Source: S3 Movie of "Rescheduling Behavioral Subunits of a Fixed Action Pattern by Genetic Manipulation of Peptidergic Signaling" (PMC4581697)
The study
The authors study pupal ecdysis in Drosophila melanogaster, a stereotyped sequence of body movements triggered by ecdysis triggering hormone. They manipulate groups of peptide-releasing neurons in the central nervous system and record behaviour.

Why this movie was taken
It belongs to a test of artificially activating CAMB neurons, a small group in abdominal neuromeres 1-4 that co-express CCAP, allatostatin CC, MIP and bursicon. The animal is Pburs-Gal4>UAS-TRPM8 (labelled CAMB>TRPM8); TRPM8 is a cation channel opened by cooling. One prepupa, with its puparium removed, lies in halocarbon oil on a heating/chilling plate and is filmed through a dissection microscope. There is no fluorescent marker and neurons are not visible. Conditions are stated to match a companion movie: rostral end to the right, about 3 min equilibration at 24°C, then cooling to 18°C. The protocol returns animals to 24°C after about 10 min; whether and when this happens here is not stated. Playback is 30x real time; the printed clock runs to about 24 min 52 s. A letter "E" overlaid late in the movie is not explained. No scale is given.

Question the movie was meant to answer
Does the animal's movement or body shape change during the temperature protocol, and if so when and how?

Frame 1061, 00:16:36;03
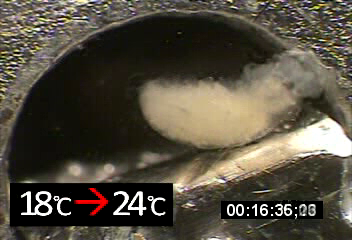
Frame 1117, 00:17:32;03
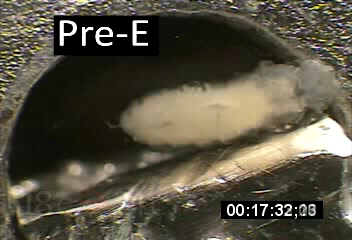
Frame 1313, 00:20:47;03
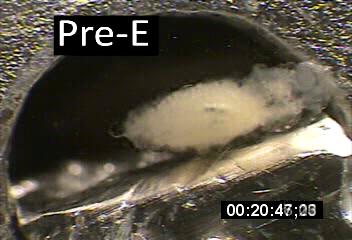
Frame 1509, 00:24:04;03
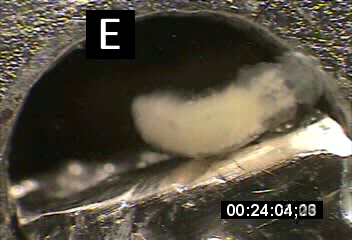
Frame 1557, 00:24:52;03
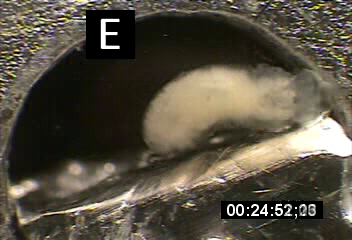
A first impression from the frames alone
A complete Pre-E then E sequence runs after the induced bout: the program is not consumed, reset or cancelled by apparent eversion. After about nine minutes labelled 'Induced E', the animal produces shallow alternating waves (from about 17:14) and then vigorous swings (from about 22:47). If the head everted at about 11:19, the second swing bout has no eversion left to perform. That suggests the natural sequence is not gated by sensory feedback from completed eversion, and that CAMB neurons can be entered midway without refractoriness. Endogenous ETH as the driver of the second sequence is inferred; the labels are the authors' judgement.

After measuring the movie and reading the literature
Whole moulting routine restarts after artificial activation ends
After neurons were switched on artificially to make a fly prepupa perform the second stage of its moulting routine, switching them off was followed by the routine starting from its first stage, as the authors themselves report and plot.

Three things the wider claims need could not be tested: CAMB activity, ETH release, and animals with against without eversion. In the companion film the measured phases also do not separate.

Pupal ecdysis in the fly runs in a fixed order: shallow rolling pre-ecdysis contractions, vigorous ecdysis swings that evert the head, then post-ecdysis. Here cooling opens TRPM8 in CAMB neurons and a prepupa swings out of order. The first reader noticed that pre-ecdysis and ecdysis then follow, though the head may already have everted.

In the one S3 animal the behaviour is there. Midline bend, measured without captions, is quiet at 24C (2.8 px range), slow at 18C (22.5 px, one cycle per 1.75 min), includes one large swing during warming, then shows seven smaller regular cycles (16 px, 0.78 min apart) under Pre-E, and three larger, faster ones (34 px, 0.5 min) under E. No tested 2.2 min window of Pre-E exceeds 18 px. By eye, pale tissue enters the grey anterior zone at 11:09-11:24 and stays; two attempts to measure this failed. The film stops two minutes into E.

The companion CCAP>TRPM8 film carries the same sequence of labels, but its Pre-E is as large as its E (67 and 65 px). The paper describes intermittent ecdysis contractions during pre-ecdysis, which could account for it.

The paper reports the finding. After return to 24C the sequence 'invariably ensues in its entirety' and CAMB-induced ecdysis is followed by the natural sequence. Fig 6B plots it for 12 CCAP and 10 Pburs animals. The Discussion proposes positive feedback onto ETH-releasing Inka cells, or rebound of an inhibited pre-ecdysis circuit, and calls its tests of negative feedback inconclusive.

The interpretation is partly supported. That the program runs again is seen once here and reported for all their activation experiments. An independent, unaffected endogenous clock is less likely, because in Fig 6B pre-ecdysis starts just after rewarming with small spread while controls are later and very variable (by eye, inference). The claim about sensory gating is weak: normal swinging continues about ten minutes after eversion, and phase-matched activity occurs in excised nervous systems. Absence of CAMB refractoriness is untested.

Verdict: an observation confirmed in one animal, already the authors' own result, with its open question, feedback or rebound, also stated by them.

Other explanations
1. Endogenous ETH release on the animal's own schedule, unaffected by the first bout (the reader's picture). For: animals were staged near natural ecdysis and the authors call the second sequence 'natural'. Against: onset tightly locked to rewarming, unlike variable controls (Fig 6B). About 8%.
2. Lingering CAMB activity alone gives both late phases. For: swinging persists 1-3 min after rewarming, a large swing at 16.7 min in S3, and full-size swings through labelled Pre-E in S2. Against: S3 shows 5.6 min of smaller, faster cycles before the swings double. About 7%.
3. One continuous natural sequence, ETH released before cooling. For: staging. Against: no cycles at baseline in either film; no pre-ecdysis before induced E in either genotype. About 2%.
4. Rewarming only speeds up continuous swinging. For: swings are slower at 18C in controls (Fig 6C), and S2 amplitude barely changes. Against: in S3 amplitude doubles within Pre-E to E, after the warming label has gone. About 3%.
5. Captions, drift or splicing. Against: measured without labels, quiet baseline. Under 1%.
Wider claims that do not follow: 'not gated by feedback from completed eversion', since swinging normally continues about 10 min after eversion and S3 eversion is only seen by eye; 'no CAMB refractoriness', since no neuron was recorded.

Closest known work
PMC4581697 (source, opened): nearest and the same result, including this movie, with n=10 and n=12 and mechanisms proposed. Left as new: nothing in the main observation; only the by-eye note that restart onset is tighter than control onset, which is readable from their own Fig 6B.
PMC5720592 (Diao 2017, passages read): 1 min dTrpA1 activation of ETHRA/CCAP neurons after Phase I onset ends Phase I, starts Phase II, then Phase III. Same: early entry into ecdysis via overlapping neurons. Differs: activation follows the natural start; passages read describe no return to Phase I. It also reports phase-matched ETH-evoked activity in excised CNS, without sensory feedback.
PMC8331185 (eLife 2021, passages): swings slow after head eversion; head sensory feedback proposed as a checkpoint for P2. No restart in passages read.
PMC5158135 (Mena 2016, passages): CCAP responses depend on downstream peptides; near-complete ETH release fuelled by EH feedback. No restart in passages read.
PMC12393706 (2025, passages): EH receptor in Inka, CCAP and Vm neurons, relevant to the feedback route; TrpA1 activation scored for lethality.

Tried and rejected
Pale mask area as an eversion measure: jumps with swing side. Pale fraction in a fixed anterior box: no usable step at the visible head change, so its result does not count either way. Separating Pre-E from E by bend range in S2: failed, 67.4 against 65.3 px. Counting from captions alone: replaced by label-free bend with three prominences and a windowed comparison. Literature searches: among titles and openings returned I saw no independent report of a restarted sequence; this is not proof of absence.

